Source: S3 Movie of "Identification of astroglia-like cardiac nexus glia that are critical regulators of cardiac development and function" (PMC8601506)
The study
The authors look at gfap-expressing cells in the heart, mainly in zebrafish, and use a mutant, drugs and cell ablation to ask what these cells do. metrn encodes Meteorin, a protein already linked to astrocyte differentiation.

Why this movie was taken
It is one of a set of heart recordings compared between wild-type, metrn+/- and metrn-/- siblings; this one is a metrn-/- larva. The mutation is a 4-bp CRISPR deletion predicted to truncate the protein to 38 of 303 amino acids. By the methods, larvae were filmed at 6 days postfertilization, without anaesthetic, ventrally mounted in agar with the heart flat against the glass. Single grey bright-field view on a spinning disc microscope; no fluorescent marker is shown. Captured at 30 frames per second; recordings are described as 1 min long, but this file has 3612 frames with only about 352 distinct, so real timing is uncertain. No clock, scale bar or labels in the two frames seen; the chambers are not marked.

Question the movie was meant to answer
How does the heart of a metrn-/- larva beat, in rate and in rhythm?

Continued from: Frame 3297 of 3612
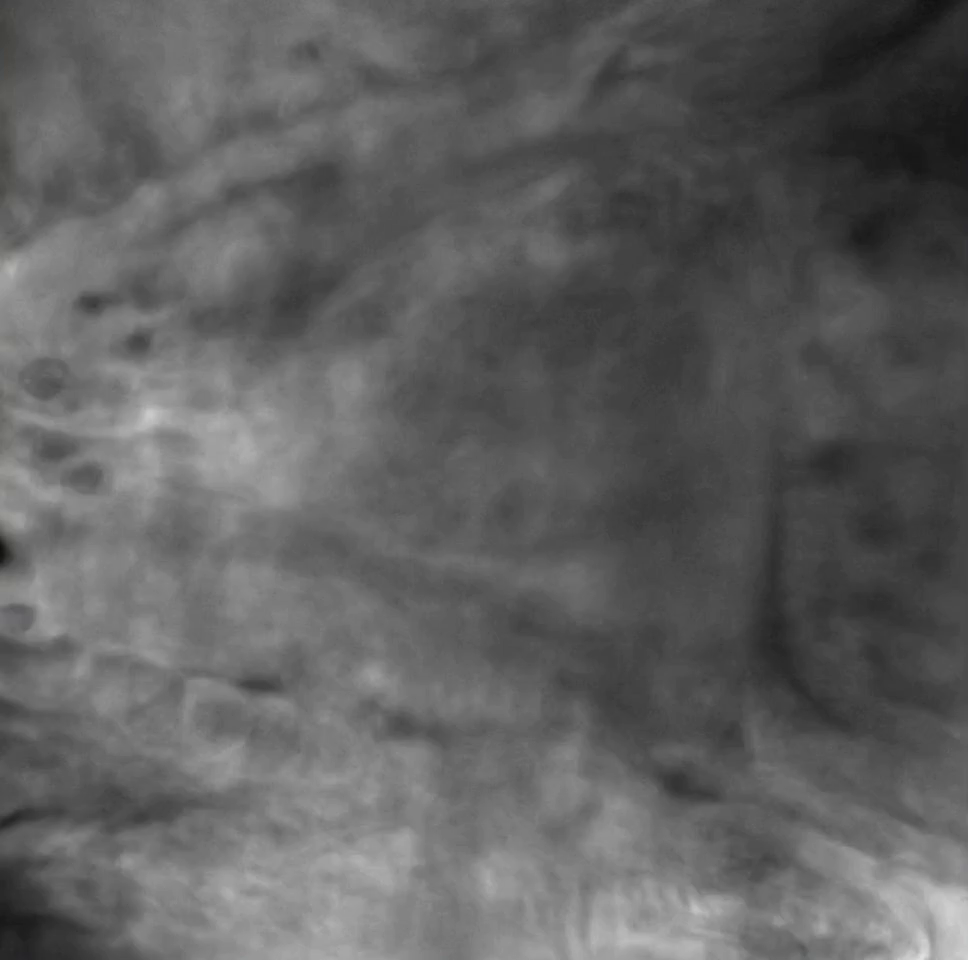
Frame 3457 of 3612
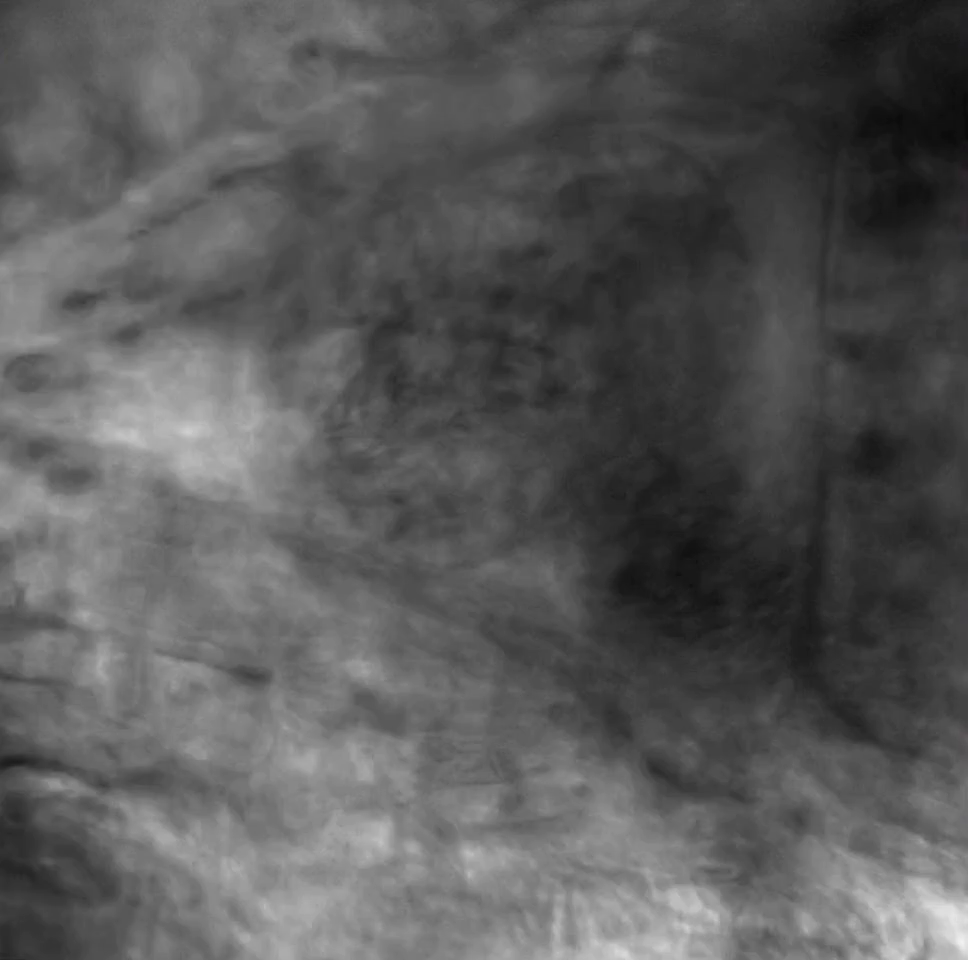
The heart has slowed again, and the ventricle is now full in a long diastole. After one more quick ejection, the ventricle turned dark and mottled while the lower atrium stayed dark, and both held that state over several images without contracting. The larva then moved and the whole field shifted and blurred. As it settled, the lower atrium paled, and in the next image the ventricle was pale and drawn in above an open crescent. That ejection came about eight distinct images after the last, roughly 1.4 seconds if the recording lasted one minute. A second long filling followed and is still under way: the ventricle is dark and coarsely mottled, and the lower atrium is a dense, granular pool, probably packed erythrocytes.

The slowing began before the large body movement, so that movement did not cause it. The atrium stayed full through both pauses, which points to a late pacemaker rather than blocked atrioventricular conduction.

A thin curved outline and a pale strip inside the sharp edge accompanied these distended states, probably the outer border of the heart beside pericardial fluid. The ventricle is coarsely mottled although nearby cells are soft, which places the texture in the heart, as trabeculae or blood cells that show because the wall is nearly still, rather than overlying skin.

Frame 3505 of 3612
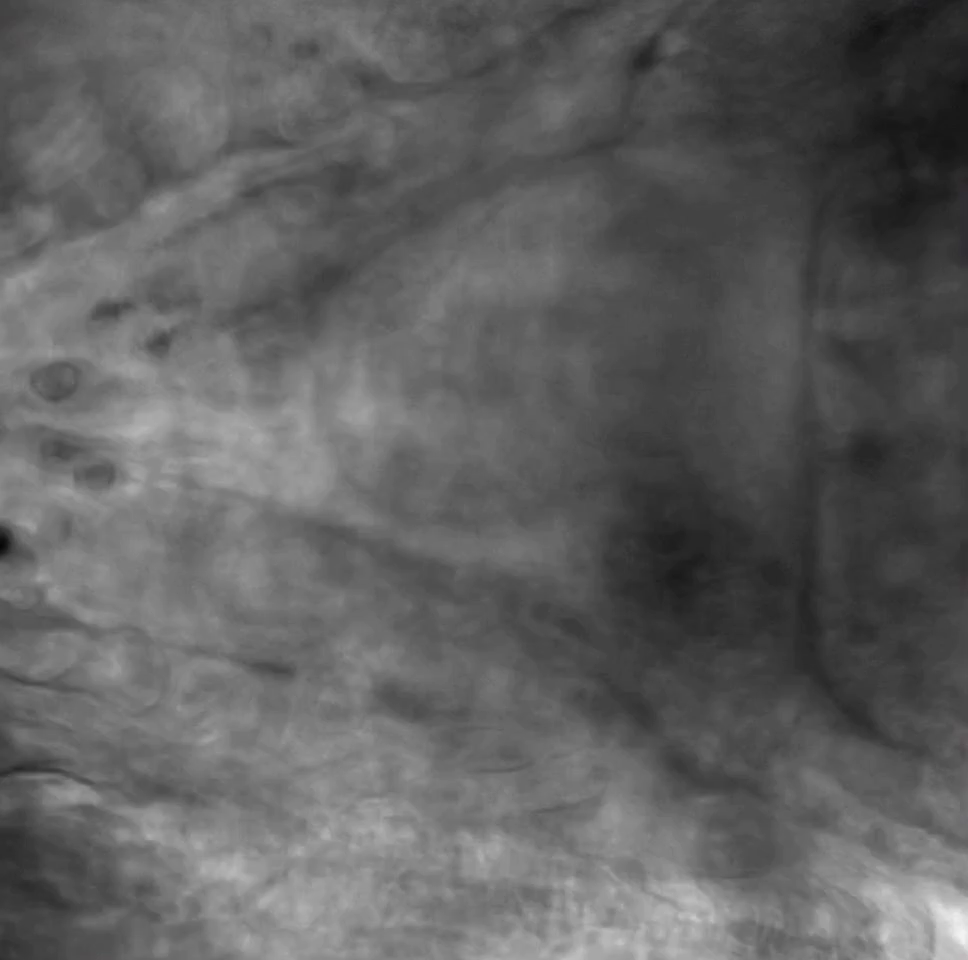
The heart has ended its long diastole, passing from full filling through atrial contraction to ventricular ejection. At first the mottled ventricle and dense lower atrium hardly change over four successive distinct images, so both chambers are full and resting. The lower atrium then pales while the ventricle stays fairly dark, as expected if the atrium has pushed erythrocytes forward. Now the ventricle is much paler and smoother above a well-defined crescent, and the lower atrium is dark again, which fits ejection with atrial refilling.

This ejection comes about eleven distinct images after the previous one, close to 1.9 seconds if the recording lasted one minute, about five times the interval in the faster rhythm. Atrial and ventricular contraction themselves still take about one image each, so it is diastole that has lengthened rather than the whole sequence running slow. The atrium also leads the ventricle as normal conduction requires.

The sharp curved edge moved toward the heart as the atrium paled and partly returned as it darkened, again fitting a tug from the beating atrium. Cells at the tapering end crept toward the heart throughout, so body movement or a depth change contributes and may help smooth the ventricle.

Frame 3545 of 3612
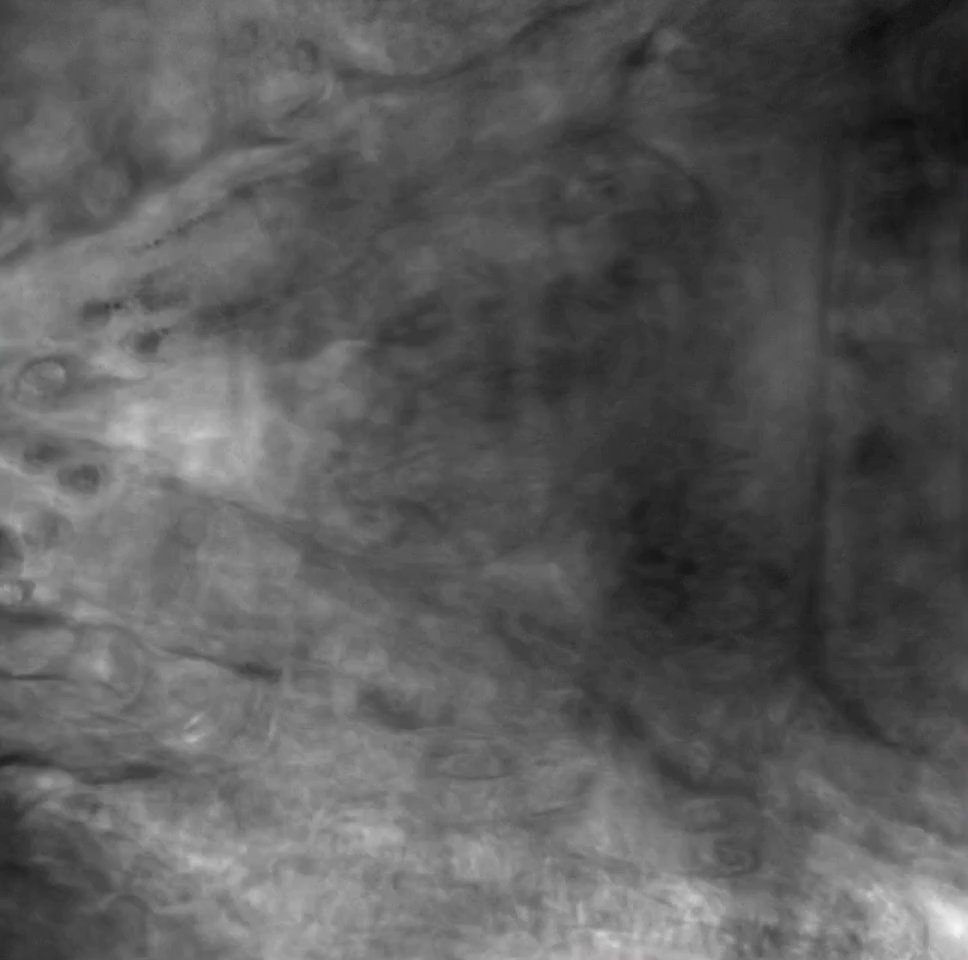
The ventricle has relaxed and is refilling before the atrium contracts, in another prolonged diastole. Starting pale and smooth, it gains a dark core inside a paler rim, then becomes broadly dark and mottled as the crescent beneath it shrinks to a wedge. The change runs one way over successive distinct images, so it is one filling followed in order. The lower atrium stays dark throughout, although its pool is less dense for part of the time. This fits blood flowing passively through the open atrioventricular valve, with returning erythrocytes replacing it, rather than a completed atrial contraction.

The fine streaks and mottling may be trabeculae or blood cells, but cells beside the heart also sharpened after a brief blur, so a depth change contributes. Cells at the tapering end moved away from the heart, and the upper part of the sharp curved edge moved outward on the opposite side. The swelling ventricle could push both, although the blur points to some body movement too.

In the faster rhythm the ventricle would have ejected again within two or three images. Here it has not, so the pacemaker is still firing late.

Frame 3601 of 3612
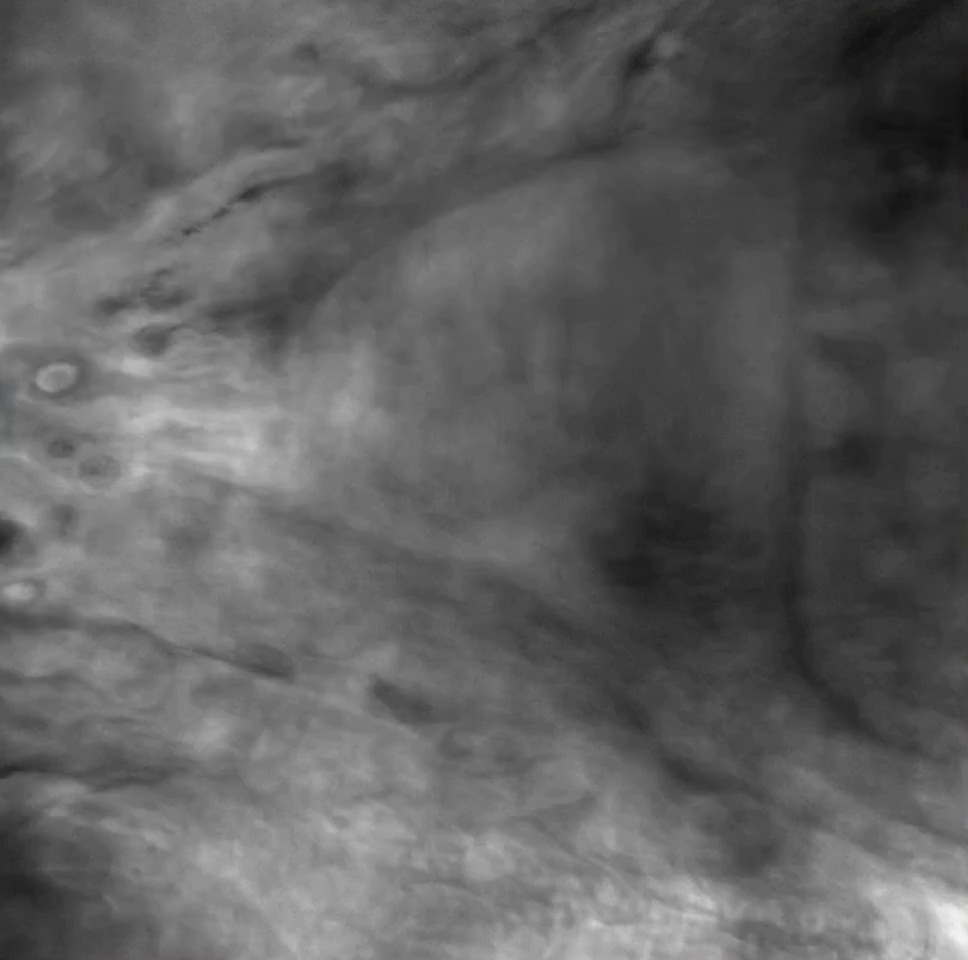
The heart has gone from a long filling through atrial contraction to ventricular ejection. The ventricle stays dark and mottled beside a full lower atrium over several successive images, its texture sharpening with the surrounding cells. Then, after a brief body movement, the lower atrium pales while the ventricle keeps a dark core inside a paler rim. Now the ventricle is pale, with a smooth upper wall drawn in from the neighbouring tissue, and the lower atrium is again a dense pool, probably erythrocytes. Softer focus helps smooth the ventricle but would not concentrate that pool.

Cells at the tapering end and the sharp curved edge have both drawn toward the heart, as if ejection reduced heart volume inside the pericardium. The edge stays drawn in although the atrium has refilled, so my atrial-tug explanation is incomplete. Transverse streaks at the tapering end gave way to lengthwise ones, perhaps outflow tissue stretched by the contracting ventricle.

This ejection falls about nine distinct images after the last, roughly 1.5 seconds if the recording lasted one minute. The metrn-/- heart is therefore still beating slowly as the movie ends, with long diastoles but with the atrium still leading the ventricle.

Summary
The larval zebrafish heart is a two-chambered pump. Pacemaker cells trigger the atrium, conduction slows at the atrioventricular canal, and the ventricle then ejects. In this metrn-/- larva the chambers traded blood throughout, but the rhythm came in two forms. Frame numbers serve as times.

From the start to about 1110, and again from 1457 to about 3300, the beat was fast and regular, with the ventricle pale and the lower atrium dark after ejection and the reverse after atrial contraction. From about 1150 to 1457 the heart slowed. The ventricle darkened over several successive images, the atrium stayed full, then the atrium paled and the ventricle emptied one image later (ejections near 1198, 1226, 1289, 1317, 1387 and 1457). From about 3312 to the end it slowed more deeply (ejections near 3312, 3396, 3508 and 3601).

Body movements interrupted the view, notably around 113–141, 737, 1128–1149, 1353 and 3361–3382. Chamber identities are inferred from wall and blood patterns; no valve was resolved.

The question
The movie answers it in part. Outside the slow stretches the chambers cycle at 0.44–0.46 per distinct image with no dropped beat detected. The 352 evenly spaced images, if they span one minute (3612 frames would, at 60 per second), put this near 2.6–2.7 beats per second, about 155–160 per minute. Sampling this coarse also allows about 3.2; the faster value would run the cycle backwards relative to the order seen in the slow beats, so it is less likely. If the recording lasted two minutes, the rate would halve.

The rhythm is not constant. In the slow stretches ejections lie 3–7 images apart (about 0.5–1.2 s) in the first and 8–11 apart (about 1.4–1.9 s) in the second, against 2.2 normally. Diastole lengthens, while atrial and ventricular contraction still take about one image each and the atrium leads the ventricle each time. The atrium does not empty during the pauses, so a late pacemaker fits better than atrioventricular block.

The wild-type movie has the same image spacing and cycles at nearly the same rate, about 0.45 per image, without a comparable slowing. One larva of each genotype cannot show that losing Meteorin causes the pauses.

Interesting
1. The two reversible slowings with long diastoles look like episodes of bradycardia. Head-fixed larvae slow their heart while freezing [PMC12002292], so autonomic, perhaps vagal, drive is a candidate, and loss of cardiac glia might alter it; that is a guess. The first slowing followed a body movement, but the second began before one, and other movements slowed nothing. Confidence in the slowing is high, in its cause low. Many siblings filmed fast enough to resolve each beat, with and without atropine, would test it.

2. In the slow stretches the ventricle darkens while the atrium stays full (for example 3505–3571), which fits passive filling before atrial contraction. Confidence is moderate, since the images are successive moments of one diastole. High-speed imaging of labelled erythrocytes and myocardium would measure how much blood arrives before the atrium contracts.

3. Mottling within the ventricle is sharpest during the pauses, even when compared with fast-beating moments of similar tissue focus. Trabeculae or packed blood cells probably show because the wall is nearly still. Altered trabeculation in the mutant is therefore not needed to explain it. Confidence is moderate; myocardial and erythrocyte reporters at matched phases in all genotypes would settle it.

